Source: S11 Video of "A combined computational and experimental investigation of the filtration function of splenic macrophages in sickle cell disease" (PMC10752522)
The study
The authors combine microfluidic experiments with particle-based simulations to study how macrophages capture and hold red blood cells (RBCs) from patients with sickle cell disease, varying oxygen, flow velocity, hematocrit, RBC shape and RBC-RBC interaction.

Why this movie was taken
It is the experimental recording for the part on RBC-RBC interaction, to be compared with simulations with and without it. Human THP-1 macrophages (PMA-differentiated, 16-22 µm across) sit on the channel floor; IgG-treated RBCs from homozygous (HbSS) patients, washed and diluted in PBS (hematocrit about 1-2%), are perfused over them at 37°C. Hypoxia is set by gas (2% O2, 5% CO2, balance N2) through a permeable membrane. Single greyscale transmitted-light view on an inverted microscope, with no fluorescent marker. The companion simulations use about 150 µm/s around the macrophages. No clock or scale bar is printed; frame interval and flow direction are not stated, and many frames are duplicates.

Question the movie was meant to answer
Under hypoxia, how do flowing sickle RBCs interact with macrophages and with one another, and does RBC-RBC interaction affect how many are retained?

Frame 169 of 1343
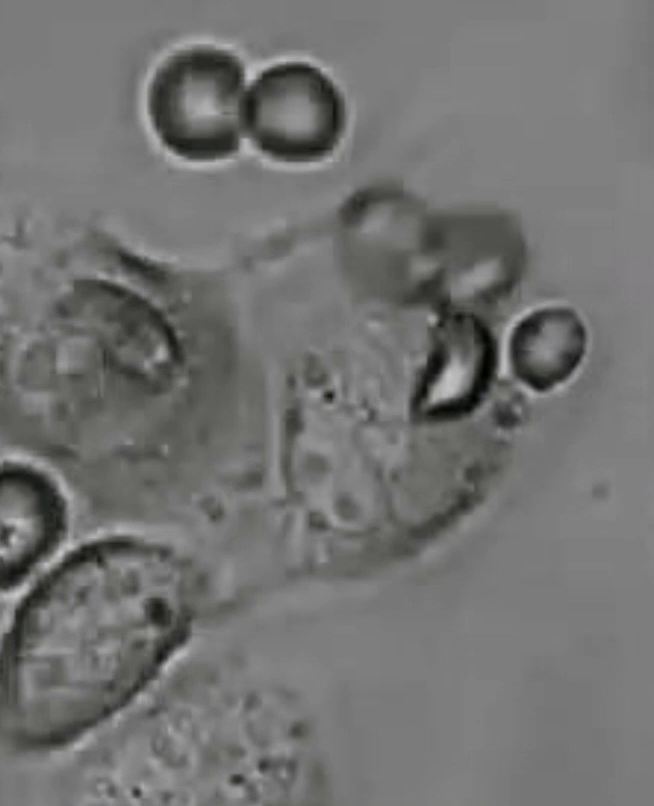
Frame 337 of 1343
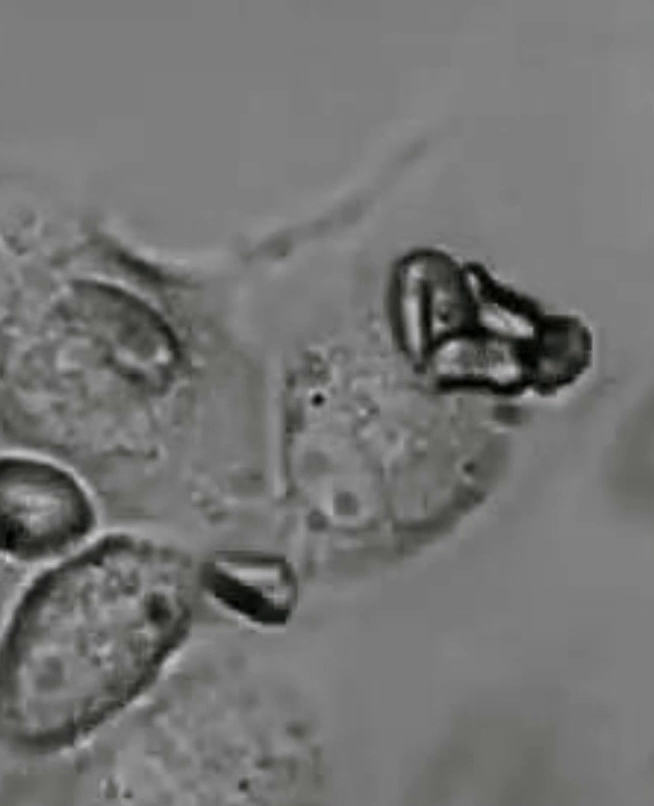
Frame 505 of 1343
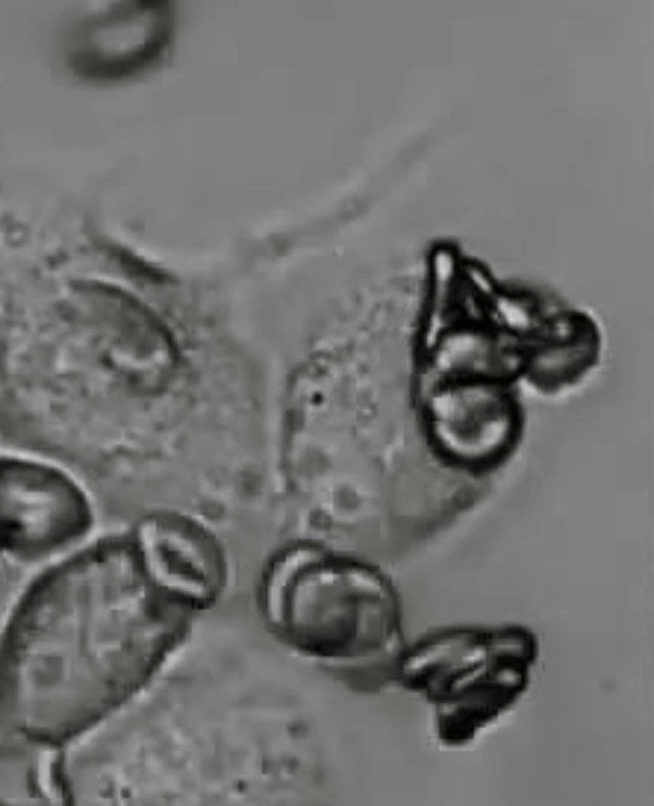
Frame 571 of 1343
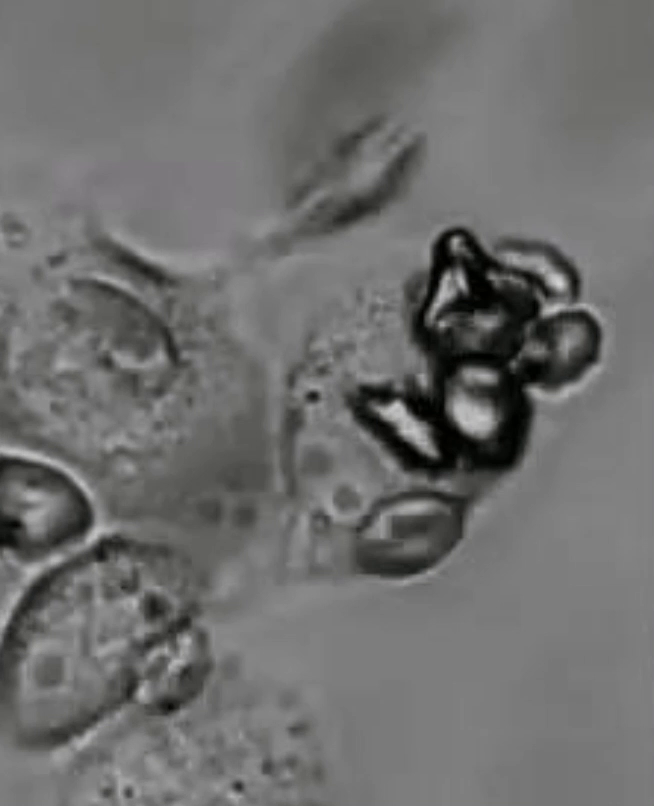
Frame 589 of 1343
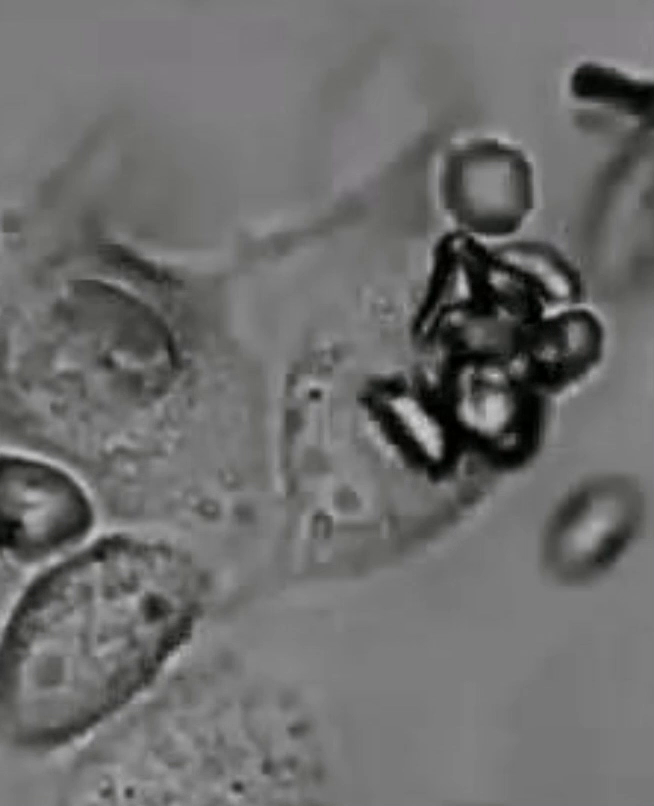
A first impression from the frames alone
Multi-cell RBC clumps are common in a dilute, washed suspension. Compact clumps or touching groups recur (for example 153, 306, 505, 697, 805, 956, 1147, 1262), although the background gives hematocrit of about 1-2% in PBS, where plasma-protein bridging should be minimal. Some are blurred, at another height, so not all clumping is surface rolling. The clump leaving the neighbouring macrophage by 805 shows that macrophages can also release aggregates. Inference: clumps may come from IgG crosslinking, hypoxic sickle-cell adhesion, or clusters shed from upstream macrophages. The first would mean that the RBC-RBC interaction seen here partly reflects the opsonising treatment.

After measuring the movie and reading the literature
Sickle cell clumps drift past under low oxygen
In one low-oxygen movie, 9 of 212 moving objects (about 4%) were sickle-cell clumps larger than three cells, against about 0.5% expected from chance overlap; the paper already describes such aggregates, and what holds them together was not tested.

The first reader noticed that sickle red cells often pass in clumps although the suspension is washed and dilute. Are these real clumps or cells overlapping in projection, and what holds them together? The second question is untested: no movie omits IgG, no inlet or upstream field was recorded, and oxygen was compared using one movie each.

The movie contains 224 distinct images. I segmented moving cells and compared object size with a chance model that scatters the same number of single-cell outlines. In this hypoxic movie 54 of 212 objects were larger than 1.7 cells (25.5%, chance 7.0%) and 18 were larger than three cells (8.5%, chance 0.5%). A hand audit, by one reader and not blind, kept about 40 of the 54 and only 9 of the 18, that is 4.2%. The excess survives but is about half of what the automatic count suggests, and the chance model ignores blur. Two clumps hold together over three images each, 1141-1153 and 403-415. Against this, the pair touching at 169 is apart at 175, and a normoxic pair overlaps and then separates. Several frames named by the reader are such loose groups.

In the normoxic movie S7, 12% of 1161 objects were larger than 1.7 cells, also above chance (4.5%), but only 6 (0.5%) were larger than three, from about three events. Low oxygen may therefore favour large clumps, but patient, flow and field may differ, and some grouping occurs without hypoxia. Of the other hypoxic movies, viewed but not scored, S14 shows mobile groups and S9 does not show the same abundance.

The Methods describe IgG treatment of the red cells and no IgG-free arm. If the S7 cells were treated too, IgG alone seems not enough for large clumps; this is inference. Shedding by macrophages probably occurs once, between 799 and 805. The overall clumped fraction is steady (29, 26, 23% by thirds), but audited large clumps number 1, 5 and 3, too few to exclude shedding. Incomplete dispersion also remains possible.

The paper treats aggregation as the subject of this experiment: Fig 4C draws an aggregate arriving at a macrophage. The nearest other paper, PMC9963977, attributes clustering on attached cells to agglutination. In what I read, neither counts clumps in flow or asks about IgG. What is left is a count against chance in one movie and a caution about an uncontrolled factor: a modest extension of a reported phenomenon.

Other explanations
1. IgG crosslinking (about 15% as main cause). For: 0.5 uM IgG was added, specificity not stated. Against: the Methods describe IgG for all RBCs, so S7 cells should carry it yet show few large groups; this inference fails if IgG acts only with sickling or hypoxia. Pairs above chance in S7 are compatible with it. Not testable here.
2. Shedding from macrophages upstream (about 15%). For: a captured clump disappears between 799 and 805; audited large clumps are 1, 5, 3 by thirds, fewest before captured clusters grew. Against: the overall clumped fraction is flat (29, 26, 23%) and large groups are visible at 79, 181 and 211. Upstream was not imaged.
3. Incomplete dispersion after pelleting and storage up to five days (about 15%). For: variance/mean 1.54 suits pre-formed packets. Against: S7 cells, prepared by the same stated method, are 0.99.
4. Projection overlap, crowding and defocus merging only (about 5% for all groups). Explains many pairs: null 7% of objects, pairs seen separating, 14/54 errors. Does not readily explain 9 audited large clumps or the coherent ones.

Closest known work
PMC10752522 (source, opened): same movie; describes aggregate capture; does not count clumps or ask their origin.
PMC10312537 (preprint, passages opened): same, and states that hypoxic sickle RBCs adhere to other sickle RBCs.
PMC9963977 (PNAS 2023, passages opened; nearest): THP-1 macrophages and HbSS cells under hypoxia; upstream RBCs cluster on attached ones 'due to agglutination', and a few RBC-to-RBC adherences were seen by fluorescence. Differs: attached cells, not clumps in free flow; no IgG opsonisation found in the passages read (SI not available).
PMC5291206 (search listing only, not opened): abstract says IgG blood typing needs an indirect agglutination step; a lead only.
Left as new: only a count of clumps in flow against chance in one movie, and the note that IgG is an uncontrolled factor.

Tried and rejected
Tracking all cells: only slow objects are recognisable from one distinct image to the next. Raw object area alone: the gallery showed blur merges and contact with adherent cells, hence the audit, which removed half of the objects larger than 3 cells. A first null simulation gave no output; a lighter one was run. Treating touching pairs as bonded: pairs separate in S11 and S7. Using the flat thirds to dismiss shedding: dropped, since audited large clumps (1, 5, 3) are too few. S9 and S14 were not scored: S9 has few sharp mobile cells, S14 changing flow and illumination.

